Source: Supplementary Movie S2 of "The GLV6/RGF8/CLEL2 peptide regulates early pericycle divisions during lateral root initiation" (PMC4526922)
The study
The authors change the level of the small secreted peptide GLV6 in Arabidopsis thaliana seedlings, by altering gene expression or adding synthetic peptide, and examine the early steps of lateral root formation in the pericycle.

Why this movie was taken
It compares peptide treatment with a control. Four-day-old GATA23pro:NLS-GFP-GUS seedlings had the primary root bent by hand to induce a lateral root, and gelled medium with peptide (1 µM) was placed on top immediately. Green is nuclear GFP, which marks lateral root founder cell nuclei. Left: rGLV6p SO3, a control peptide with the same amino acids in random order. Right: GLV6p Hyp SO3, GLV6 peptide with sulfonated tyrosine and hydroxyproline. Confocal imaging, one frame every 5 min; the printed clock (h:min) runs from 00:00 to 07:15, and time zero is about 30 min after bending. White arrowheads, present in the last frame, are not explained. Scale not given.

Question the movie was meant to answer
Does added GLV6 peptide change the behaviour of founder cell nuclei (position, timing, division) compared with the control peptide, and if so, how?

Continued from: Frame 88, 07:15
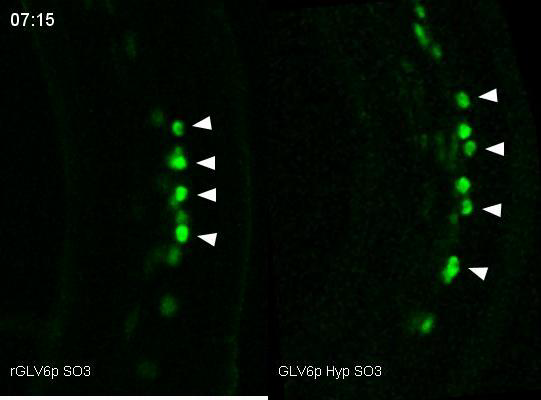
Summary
After bending, pericycle cells acquire founder identity. From other work, auxin drives this and switches on GATA23; nuclei then migrate together toward a shared wall and the cells divide asymmetrically (PMC8227676). Both roots begin with faint, slim nuclei. By 01:40 GFP has risen and nuclei move individually, stopping and reversing. The marked control nuclei converge mostly from 02:45 to 03:20; the GLV6 pair starts much farther apart and converges mainly from 03:20 to 04:40. Mitosis appears as dispersal of NLS-GFP, then its return to two compact nuclei. The marked control cells disperse by 04:05 and 04:50, giving clear daughters by about 04:40 and 05:15. The marked GLV6 cells disperse by 04:45 and 05:15, giving daughters by 05:10 and 05:45–06:00. Further cells then divide in both roots, including cells overlapping the marked file. Sisters separate and drift toward facing daughters of neighbouring cells. By 07:15 each root carries a row of compact daughter nuclei.

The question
Partly. GLV6 does not block nuclear migration or mitosis, but here convergence is later and less complete: just before the first breakdown the marked nuclei are about three nuclear lengths apart with GLV6 (04:40) and two in the control (04:00). The marked GLV6 cells enter mitosis 25–40 min later. Divisions cover a longer stretch, with about five well-supported and two probable, against three and two in the control, so the difference in number is uncertain. At 05:50 and 07:15 the inner marked daughters lie about twice as far apart with GLV6, assuming equal scale, but normalised to sister spacing the final difference is small (1.1 against 0.9). These differences may be ordinary variation between roots. In the paper's other movie, whose labels name no peptide, the marked nuclei are still three or more lengths apart just before dispersing at about 05:00 on its own clock, and the inner daughters then sit about 1.6 sister spacings apart. From other work, surplus GLV6 affects nuclear migration and the first division (PMC4526926). This movie is compatible with that, but one root each, different starting distances and invisible walls mean it cannot prove it.

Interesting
Founder cell nuclei backtrack and pass one another before division (control, 02:00–04:00). Migration may be a biased search, not a one-way march. I am confident of the reversals, less of their cause. Three-dimensional imaging with a membrane marker, plus actin or myosin disruption, would test this.

Dispersal to re-formed nuclei takes about 25–30 min in both roots, although entry differs. GLV6 may affect preparation for division more than mitosis itself. I am moderately sure about the duration, with 5 min sampling, and unsure about the peptide. Cell-cycle and microtubule reporters in many roots would separate these.

Neighbouring and overlapping cells divide in a staggered series, and daughters then drift toward the next cell's facing daughters, sometimes reversibly. Neighbours may signal to each other, and polarity may outlast division. The sequence is fairly clear, but signalling is a guess, since a graded auxin response would suffice. Ablating single founder cells, with auxin and wall markers, would distinguish them.

